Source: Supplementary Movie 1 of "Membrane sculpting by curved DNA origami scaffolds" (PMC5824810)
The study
The authors build DNA origami objects about 110 nm long, with different curvatures, modelled on banana-shaped BAR domain proteins. They mix them with cell-sized giant unilamellar vesicles made of the lipid DOPC, and test how shape and membrane anchoring of the objects relate to vesicle shape. There are no living cells.

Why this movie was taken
It is a control for the osmotic stress assay. The vesicle was pre-incubated with Q0, a quarter-circle origami without the cholesteryl anchors used to attach the objects to membranes. At t = 0 s the outer solution is made more concentrated (about 10% higher osmolarity, by adding a glucose solution), to lower membrane tension. Red is the membrane dye DOPE-Atto655; green is the origami, labelled with Atto488. Single panel, confocal microscopy; images in this study were typically taken at the vesicle's equatorial plane. The printed clock runs from -50.394 s to 102.726 s, 80 frames, about 1.9 s apart on average. Scale bar 10 µm.

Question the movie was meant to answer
Where is the origami signal relative to the membrane, and do the vesicle's size and outline change after the osmotic stress, and if so how and when?

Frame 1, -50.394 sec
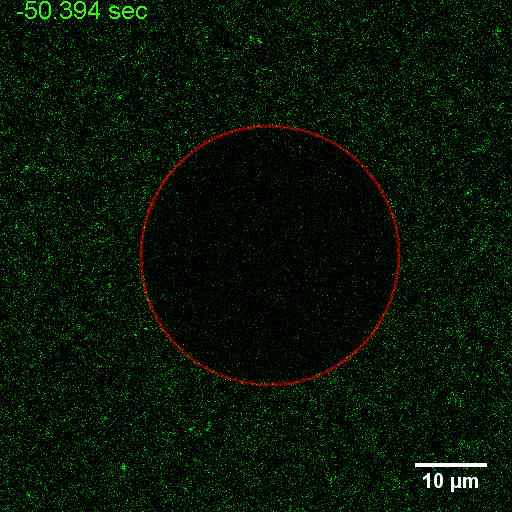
The vesicle is a closed DOPC bilayer, about 36 µm across, holding a water-filled lumen apart from the surrounding solution. Water crosses such a bilayer readily, while sugars cross very slowly and a 110 nm DNA origami essentially not at all, so lumen volume follows the osmotic balance while membrane area stays nearly fixed. The extra outside glucose should therefore draw water out. If lumen osmolarity rises by 10% to match, volume falls by roughly 9%, leaving a few percent more membrane than a sphere needs; that slack could appear as undulations, a non-spherical shape, or membrane stored in buds or tubes. The control asks what the bilayer does by itself when the curved origami cannot anchor to it.

Before the stress, the vesicle is close to spherical: DOPE-Atto655 traces one smooth, thin, circular contour with no visible undulations, buds or tubes, consistent with enough tension to suppress large fluctuations, though tension is not measured here. Q0 stays dispersed in the outer solution, with a few brighter specks that are probably small clusters. The Atto488 signal drops sharply at the bilayer and forms no rim along it, so the membrane is intact to origami and Q0 is not detectably enriched on it. The sparse signal inside is probably detector noise or out-of-focus light.

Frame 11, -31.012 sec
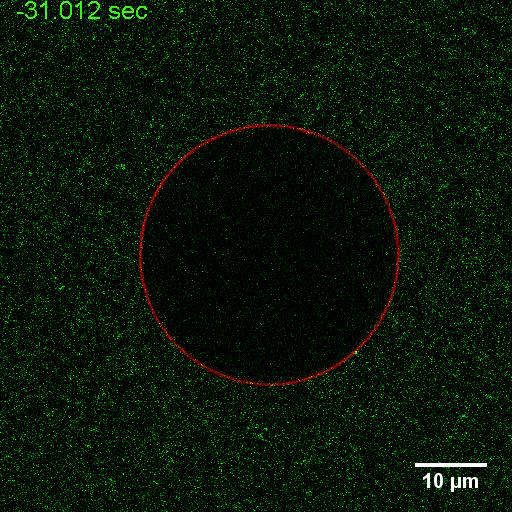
The vesicle holds steady through this pre-stress interval, with no sign of net water flow across the bilayer. Its equatorial diameter stays within about 0.1 µm of 35.9 µm, and the DOPE-Atto655 contour remains smooth and close to circular, without visible undulations. Inside and outside are therefore probably near osmotic balance. This gives a stable baseline for judging the response to glucose, although very small changes in volume or tension would go undetected.

The bilayer is not perfectly uniform. A stretch about 1 µm long on the lower flank carries extra DOPE-Atto655 at -46.5 and -44.6 s, then leaves the section. It is probably a small lipid remnant or fold attached to the membrane, and it is there before any osmotic stress.

Q0 still does not accumulate on the membrane: the Atto488 signal stays dispersed outside and the lumen stays dark. The brighter specks do not keep their places, as expected for small clusters diffusing through the thin confocal section. One speck now touches the contour, but it was not there throughout the interval, so it is more likely a passing cluster than anchored origami. Without cholesteryl anchors, Q0 has no strong means of holding on to DOPC.

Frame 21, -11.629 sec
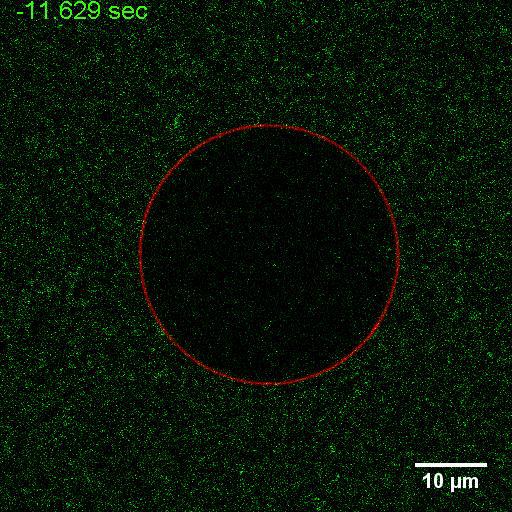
The vesicle does not change size over the last twenty seconds before the glucose addition: its equatorial diameter stays near 35.9 µm and the DOPE-Atto655 contour stays closed and close to circular. With about 39 s of baseline now showing no net swelling or shrinkage, any clear loss of volume or roundness after t = 0 can reasonably be tied to the addition rather than to slow drift.

The membrane already carries faint, mobile lipid-rich sites. One on the upper flank shows on and off from -29 s and has moved about 4-5 µm along the bilayer by -13.6 s. Another on the lower flank is clear from -21 s and moves about 2.5 µm by -11.6 s. Both travel the same way around the contour, so slow vesicle rotation or diffusion of small attached folds or lipid remnants would fit. Neither needs osmotic stress.

Q0 remains in the outer solution and is excluded from the lumen, with no Atto488 rim building up. The speck that touched the membrane at -31 s is gone from that spot at the next time point, and another touches about 3 µm away at -25 s. Brief contacts fit clusters passing by, although weak or very sparse binding could be lost in the background of free origami.

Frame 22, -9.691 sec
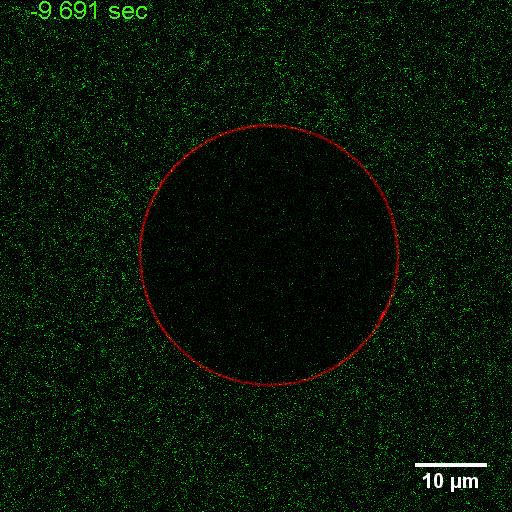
The vesicle remains in its pre-stress state over these two seconds, with no detectable net water movement: its equatorial diameter is still about 35.9 µm and the outline near-circular. Q0 remains dispersed outside, and its brighter specks have rearranged, as expected for freely moving clusters. No Atto488 rim forms on the bilayer, and the lumen stays dark.

The lipid-rich site on the lower flank is still present and slightly brighter. It has moved about 2 µm further along the bilayer in the same direction as before, so it is a real, mobile feature of this membrane rather than detector flicker. It has no matching Q0 signal and does not bend the contour visibly. A small lipid remnant or a fold too small to resolve would explain it. Its presence before the glucose step means that similar sites seen afterward cannot all be assumed to have formed by shrinkage.

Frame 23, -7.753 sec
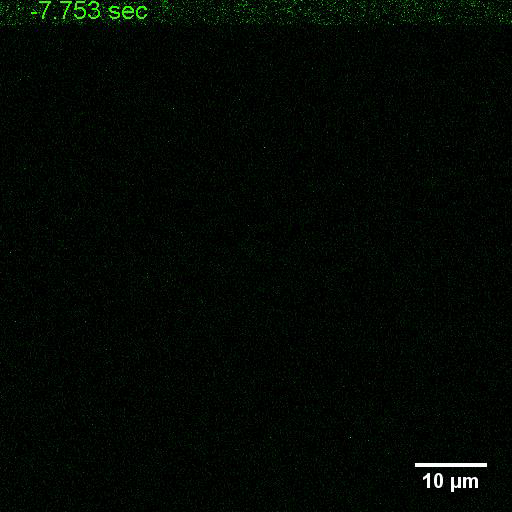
The vesicle cannot be read at this time point, and its disappearance is not evidence of rupture or shrinkage. The DOPE-Atto655 and Atto488 signals are lost across almost the whole field behind a straight edge along the scan direction. Above that edge, the outer Q0 signal still looks normal. A bursting bilayer would leave dyed membrane behind and would not darken the origami far away, so excitation or detection was probably interrupted early in this scan, perhaps as the chamber was opened to add glucose. The membrane and lumen are probably as they were two seconds ago, but vesicle size, outline and Q0 position are unknown until the signal returns.

The dark field helps with one earlier point: its residual speckle is weaker than the lumen signal was. Detector noise alone therefore probably does not explain the lumen signal, and out-of-focus fluorescence likely contributed, though a trace of Q0 inside cannot be excluded.

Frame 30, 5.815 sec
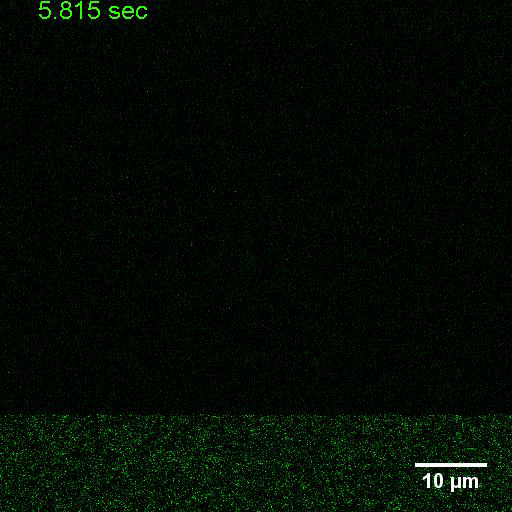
The vesicle probably starts its osmotic response while it is out of view. Signal is absent through t = 0 and returns only near the end of this scan, so the first seconds after the glucose step go unseen. Once concentrated solution reaches the bilayer, water should leave the lumen. For a DOPC vesicle this large, typical water permeability gives an equilibration time of several seconds to tens of seconds, plus mixing time. Early shrinkage may therefore be missed, but later stages could still appear.

The restored strip contains dispersed Q0 and no DOPE-Atto655 contour. The origami is still in the outer solution, but the strip is too narrow to show whether the vesicle has shrunk, deformed or been moved by flow. Its straight edge, matching the one at signal loss, supports an imaging interruption around the addition rather than membrane failure. The next complete scan must be compared with the 36 µm baseline.

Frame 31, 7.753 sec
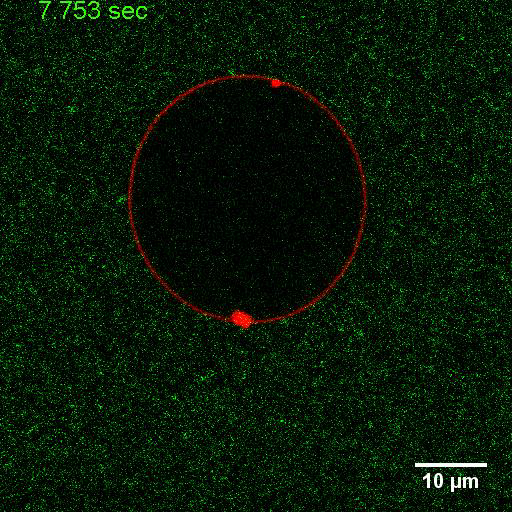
The vesicle comes through the osmotic step as a closed compartment and has probably already lost much water. Its DOPE-Atto655 contour is about 32.6 by 34.1 µm, against 35.9 µm before, and it lies about 8 µm from its old place, probably moved by flow. Drift during the scan stretches its image along the direction of travel and could account for most of the elongation, so the vesicle may still be near-spherical. A true equator of this size would mean 20-25% less volume, well beyond the roughly 9% expected. The contour is also slightly dimmer and broader than before, so the section is probably somewhat off the equator.

The bilayer now carries two bright DOPE-Atto655 clumps, one about 2.3 µm across and a smaller one nearly opposite, while the contour between them stays smooth. They are far brighter than the faint sites seen before the stress. They may be excess membrane folded into buds or tubes as the lumen shrank, but lipid debris delivered by flow is also possible; their formation was not seen.

Neither clump has matching Q0 enrichment. Q0 still forms no rim and stays outside the darker lumen, so unanchored origami is unlikely to have gathered this membrane.

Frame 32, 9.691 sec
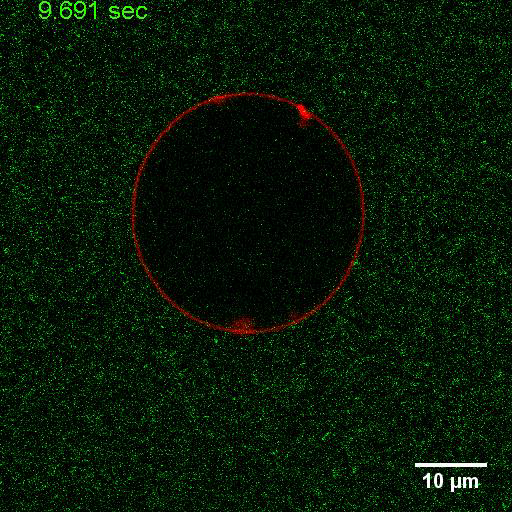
The vesicle is probably still losing water: its contour is now about 32.0 by 33.0 µm, some 0.6-0.8 µm less than two seconds ago. It has shifted about 2 µm, probably in flow, and that drift during the scan accounts for nearly all its elongation, so the vesicle itself is close to round. Taken literally, it has lost a quarter or slightly more of its starting volume, well beyond the expected 9%. Poorly mixed, locally stronger glucose could contribute, as could a section somewhat off the equator.

DOPE-Atto655 now marks four sites: a bright, elongated clump on the upper side reaching inward, and three more diffuse patches, mostly seen on the lumen side. The large lower clump has not moved along the membrane; it has become fainter and more diffuse at the same place, as expected if it is leaving focus. The inward patches could be tubes or folds pushed into the lumen, but material above or below the section would also project inside the contour, so their side of the bilayer is not settled.

Q0 still forms no rim and does not mark these sites, so anchored origami is not needed for them.

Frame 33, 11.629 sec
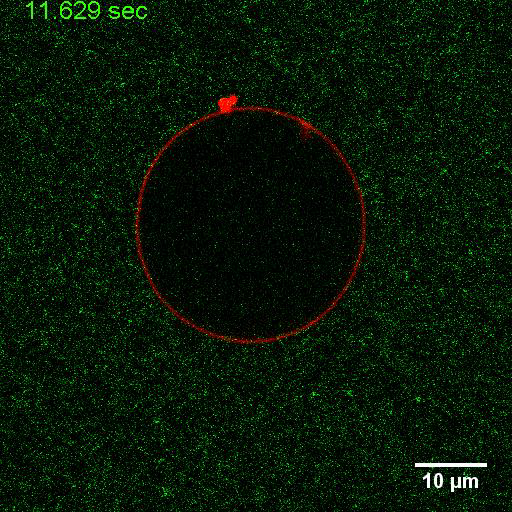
The vesicle is probably still losing water, perhaps more slowly: its contour is now about 31.5 by 32.4 µm, down roughly half a micrometre against 0.6-0.8 µm in the previous interval. One small step cannot establish slowing, and with another shift of nearly 2 µm the section may still be off the equator, so the apparent volume loss of about 30% remains uncertain. The bilayer stays closed and smooth, and its remaining elongation is about what drift during the scan would produce, so excess area is probably stored locally rather than in large undulations.

A lobed, bright DOPE-Atto655 clump about 2.3 µm across now sits outside the contour, where a faint patch lay two seconds ago. The weak inward patch on the other side of the top has also kept its place along the membrane, while the lower patches have left the plane. Since the two upper sites hardly moved around the contour, vertical drift probably brought the clump into focus, more likely than rotation within the plane or fresh budding. This clump lies on the outer side, so the membrane-rich sites are not all inward. Folded membrane or attached lipid could explain it.

Q0 marks neither structure, forms no rim and remains excluded from the lumen.

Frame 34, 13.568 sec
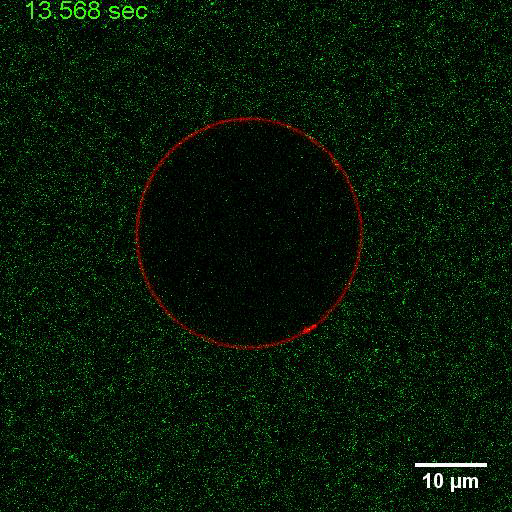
The vesicle is probably still shrinking slightly as water leaves: its contour is now about 31 by 32 µm, down roughly half a micrometre, similar to the last step, so slowing is not established. Taken as a true equator, this would mean losing about a third of the starting volume, which a well-mixed 10% step cannot explain; locally stronger glucose or a section away from the equator remains likely. The contour is also rounder, and the vesicle drifted less, about 1.2 µm, so some of its earlier elongation was probably drift during scanning.

The bilayer no longer shows its large outer clump. Reabsorbing that membrane should enlarge the contour, yet it became smaller, so the clump more likely rotated or drifted out of the plane, or detached. A compact DOPE-Atto655 spot now lies flush with the lower flank, while the inward patch has faded to slight thickening.

Q0 still forms no rim and remains excluded from the lumen.

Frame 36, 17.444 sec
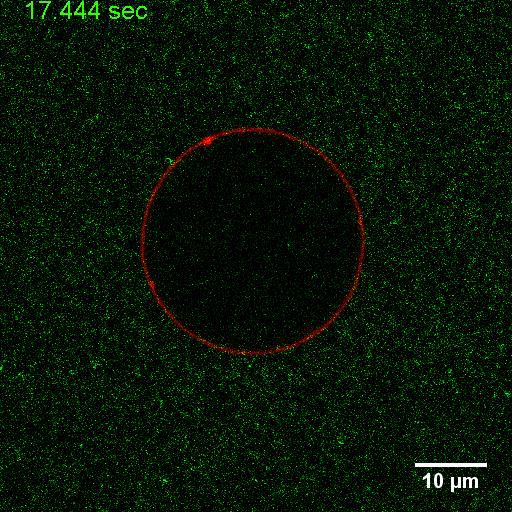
The vesicle is probably still losing water, but more slowly: its contour is now about 30.7 by 31.1 µm, roughly half a micrometre smaller over 3.9 s, about half the preceding rate. Drift has slowed as well, to about 1.2 µm over this longer interval. Slower shrinkage is expected as the lumen's sugar concentrates and the osmotic drive falls, but settling flow or a stabilising focal position would look similar. The apparent volume loss, now over a third, remains too large for a well-mixed 10% step.

The bilayer stays closed, smooth and near-circular. A compact DOPE-Atto655 clump appears near the top by 15.5 s, then moves about 2 µm along the contour, while the lower spot broadens and almost fades. A faint new spot lies on the opposite flank. This fits attached membrane or lipid carried through the section by rotation or drift better than fresh budding.

A hook-shaped Q0 cluster touches the outside at 17.4 s only, about 6 µm from the clump, so it is probably passing. Q0 forms no rim, and the lumen stays dark.

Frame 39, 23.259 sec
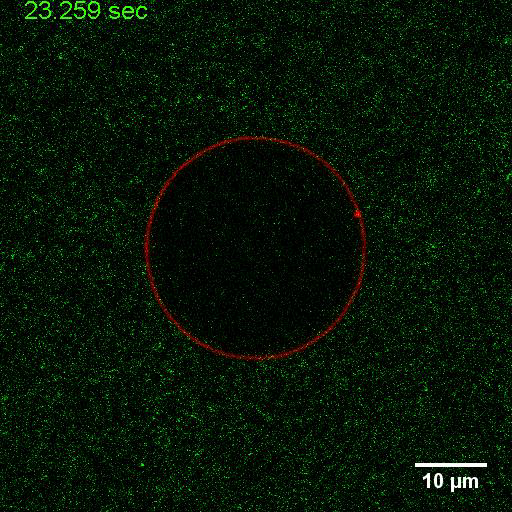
The vesicle is probably still losing a little water, and the shrinkage is tailing off, as expected when the osmotic drive weakens. Its contour is now about 30.2 by 30.6 µm, only 0.3-0.4 µm smaller over 5.8 s, less than half the previous rate; drift has also slowed, to about 1 µm in total.

The outer solution is changing too. Its Q0 signal was a little higher at 7.8 s than before the addition and has since fallen by about a quarter, evenly across the field. Glucose solution mixing in and diluting the origami would do this, so mixing may help set the pace of shrinkage, though the fall alone does not prove it.

A true sphere of this diameter would need over a quarter less membrane than at the start, far more than the one visible spot could plausibly hold. The contour remains dimmer and broader than before the stress, so the section is probably off the equator, but much membrane may also be stored out of plane.

The upper DOPE-Atto655 clump shrinks by 19.4 s and is gone by 21.3 s, when a compact spot appears on another flank and shifts 2-3 µm along the contour. Lateral diffusion or rotation could carry it.

The hook-shaped Q0 cluster left its contact site by 19.4 s, supporting a passing encounter. Q0 still forms no rim and stays outside the lumen.

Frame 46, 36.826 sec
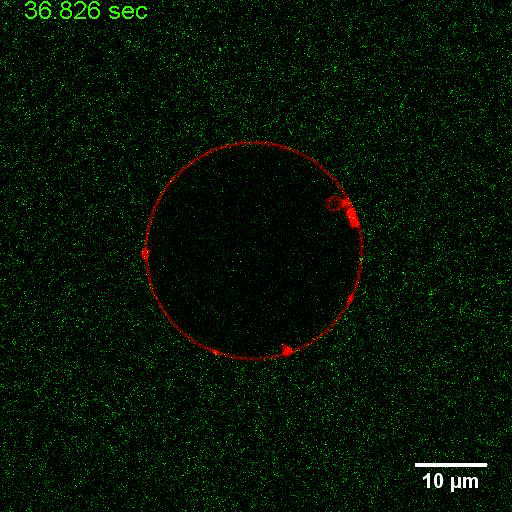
The vesicle has nearly stopped shrinking, so its osmotic response is probably close to complete. Its contour is now round at about 30.0 µm, only about 0.4 µm smaller after 13.6 s. The apparent volume loss, about 40%, far exceeds what a well-mixed 10% step allows, but the contour is still dimmer and broader than before the stress, so this section probably lies off the equator. The outer Q0 signal has fallen further, to about a third below its level at 7.8 s.

The section now shows more stored or attached lipid. The earlier spot fades by 27.1 s; at the next time point, 29.1 s, a rounded DOPE-Atto655 structure about 2 µm wide appears on the lumen side, joined to a bright clump along the bilayer. It resolves into a hollow ring, and both persist. A second, smaller ring shows at the clump's lower end at 32.9 s only. With the contour barely changing, this complex more likely moved into the section than formed within two seconds. Spherical inward buds with a taut outer membrane are known from POPC vesicles deflated in glucose (PMC10859933), so an inward bud is plausible; an older internal vesicle is also possible. The ring holds roughly 1% of the apparently missing membrane.

Q0 marks neither ring nor clump, forms no rim and remains excluded from the lumen.

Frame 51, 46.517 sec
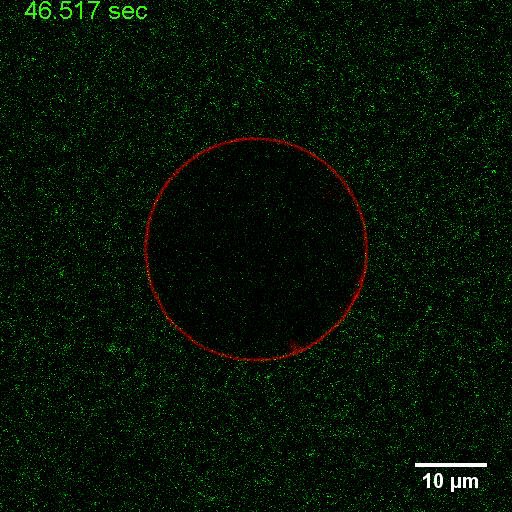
The vesicle has probably reached its osmotic end point, and the change here looks like a different slice through it rather than water re-entry. Its contour is 30 µm until 40.7 s and slightly less at 42.6 s, then widens by about 0.9 µm within two seconds and stays round, reaching 30.7 µm. Real swelling would mean regaining roughly 9% of the volume in that step while outside glucose remains raised. The DOPE-Atto655 line also grows brighter and narrower as it widens, and the ring complex drops to a faint haze in the same step. All three fit a section moving back toward the equator, through vertical drift or refocusing. The 30 µm sections therefore slightly exaggerated the shrinkage.

The ring complex left focus, so its disappearance does not show that the membrane reabsorbed it. A clump on the lower flank fades, returns bright at 44.6 s near its earlier site, bulging toward the lumen, then dims to a diffuse patch, as expected for attached membrane passing through focus. Between such sites the bilayer is smooth. Q0 still forms no rim and stays outside.

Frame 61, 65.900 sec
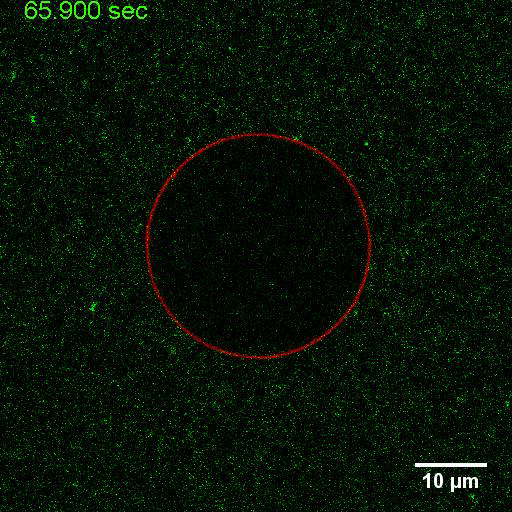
The vesicle holds its osmotic end point: its contour settles at about 30.9 µm by 50 s and then stays constant and round, with no detectable net water flow. The DOPE-Atto655 line is again as thin and bright as before the glucose, so this section is probably close to the equator. A 9% volume loss stored as buds would leave a sphere nearly 35 µm across, and this section would then have to lie about 8 µm off its equator, where the sloping membrane should look clearly blurred. Shrinkage beyond 9% is therefore probably real: taken as the equator, 30.9 µm means about 36% less volume.

The membrane's extra lipid stays mobile. The lower-flank clump is bright at 48.4 s, faint by 50.4 s and clear again at 56 s, slightly further along, then gone. A clump near the top is plain by 50.4 s, stretches into two linked foci by 60 s, with the brighter signal shifting back and forth, and is gone by 65.9 s. Attached tubes or folds diffusing through focus would fit better than steady reabsorption, since the contour hardly grows.

Q0 forms no rim and stays outside; one speck touching the bilayer at 65.9 s is probably passing.

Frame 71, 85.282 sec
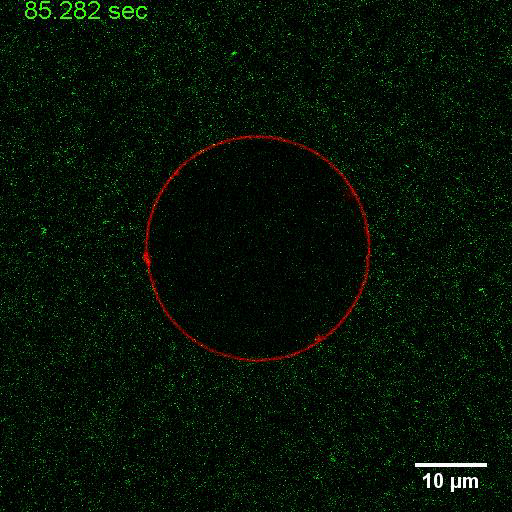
The vesicle remains at its osmotic end point: its contour stays round at about 30.9 µm for another 19 s, so neither net water flow nor sustained membrane reabsorption is detectable. Its smooth outline suggests the bilayer still has some tension, with surplus area held at local sites rather than released as large undulations.

Those DOPE-Atto655 sites behave independently. A lumen-side patch on the lower flank is present from 69.8 s, fades by about 79 s, and another appears some 4 µm away at 85.3 s. A clump on the opposite flank, faint at first, is bright and bulging slightly outward by 73.6 s; it then stays within about 1 µm. Meanwhile a diffuse inward patch on the upper flank shifts 1.5-2 µm along the membrane, and a compact spot below it, seen at 81.4 and 83.3 s, moves about 1 µm the other way around the contour. Rigid rotation would carry all sites together, so individual diffusion in the fluid bilayer, with movement through focus, fits better. Tubes, folds or attached lipid remain possible.

Q0 marks none of these sites, forms no rim and stays outside the lumen.

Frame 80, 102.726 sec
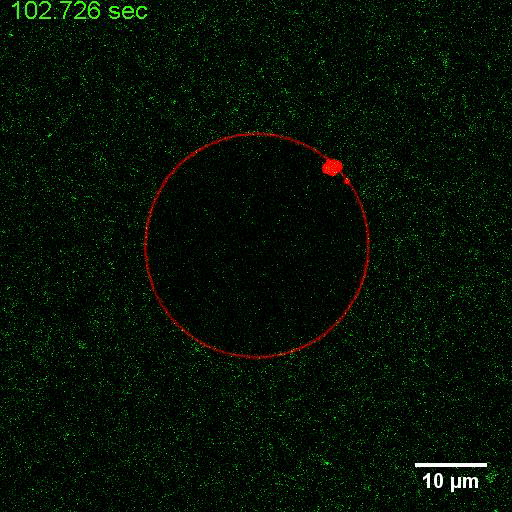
The vesicle ends at its osmotic end point, round and smooth at about 30.9-31 µm, with no detectable net water flow in these 17 s. Nearly all its shrinkage from 36 µm was over within about 25 s of the glucose step.

The membrane's extra lipid is still moving. The compact spot continues toward the diffuse lumen-side patch, covering about 4 µm between 87 and 93 s, while the clump on the opposite flank shifts the other way around the contour and is gone by 91.1 s. The lumen-side patch itself travels about 4 µm along the bilayer, brightens from 98.8 s and becomes a sharp DOPE-Atto655 clump about 2.5 µm across. From 93 s the spot keeps about 3 µm from it, like a satellite; the two may be linked. The contour does not shrink as the clump brightens, so it more likely came into focus than budded anew. In focus it straddles the bilayer, so its earlier lumen-side position was at least partly projection. Densely folded membrane left by shrinkage seems plausible, but attached lipid cannot be excluded.

Q0 marks neither clump nor satellite, forms no rim and stays outside. Without anchored origami, this vesicle shrinks yet keeps its round outline.

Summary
A DOPC bilayer passes water readily but holds back sugars and DNA origami, so concentrated glucose outside should draw water from the lumen and leave surplus membrane. From -50 to -10 s the vesicle was stable, smooth and 35.9 µm across, with Q0 dispersed outside and a few faint lipid-rich sites already moving along the membrane. Signal was lost from -7.8 s until late in the 5.8 s scan, hiding the glucose step. At 7.8 s the contour was about 32.6 by 34.1 µm; it shrank in slowing steps to about 30.4 µm by 23 s, consistent with a fading osmotic drive. It then read 30 µm in slightly blurred sections, and about 30.9 µm once the contour sharpened after 44 s, where it stayed to 102.7 s. That late widening was probably a return toward the equator, not swelling. The outer Q0 signal fell by about a third between 8 and 37 s, perhaps as glucose mixed in. Bright clumps appeared from 7.8 s and a ring from 29 s, probably surplus membrane folded locally, although attached debris is possible. They moved along the bilayer and in and out of focus. Without anchors, Q0 did not visibly take part.

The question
Q0 stays outside the vesicle, without a detectable rim on the membrane or enrichment at the clumps, before (-50.4 s) and after stress (11.6, 36.8, 102.7 s). In the study's movies with membrane-bound origami the rim is unmistakable, so this is answered clearly, except for binding too weak to see. The size response is answered partly: the contour shrinks from 35.9 to about 30.9 µm, mostly by 23 s, but its onset is hidden (-7.8 to 5.8 s), and vesicle identity across the gap is not shown. The slight elongation just after the gap is mostly explained by drift during the scan. The outline otherwise stays smooth and round, with local membrane-rich sites but no large sustained deformation.

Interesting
First, the vesicle seems to shrink too much. A true equator of 30.9 µm means about 36% less volume and 26% less surface, against 9% volume expected. The late contour is as sharp as before stress, and vesicles with bound QR3 or Q3 in the study's other movies narrow by about 16-17%, so a focus error alone is unlikely. A stronger effective glucose step or lost membrane could explain it; confidence that the vesicle shrank beyond 9% is fairly high, in the cause low. Z-stacks, outside osmolarity measurements and total membrane fluorescence would test this.

Second, the ring at 29-43 s sits on the lumen side. It could be an inward bud holding surplus area, as POPC vesicles form when deflated in glucose (PMC10859933), or an older internal vesicle; confidence is moderate to low. Q0 signal within it is too weak to tell. A brighter outside aqueous dye would fill an open bud, and photobleaching would show whether its lipid is continuous with the bilayer.

Third, membrane-rich sites move independently: between 81 and 103 s a compact spot travels 8-9 µm toward a clump while another site moves the opposite way around the contour. Fainter mobile sites existed before the stress, so not all need be products of shrinkage. They may be tubes, folds or lipid remnants diffusing in a fluid bilayer; confidence is moderate for movement, low for structure. Fast 3D tracking, super-resolution imaging and an iso-osmotic addition control would separate these.

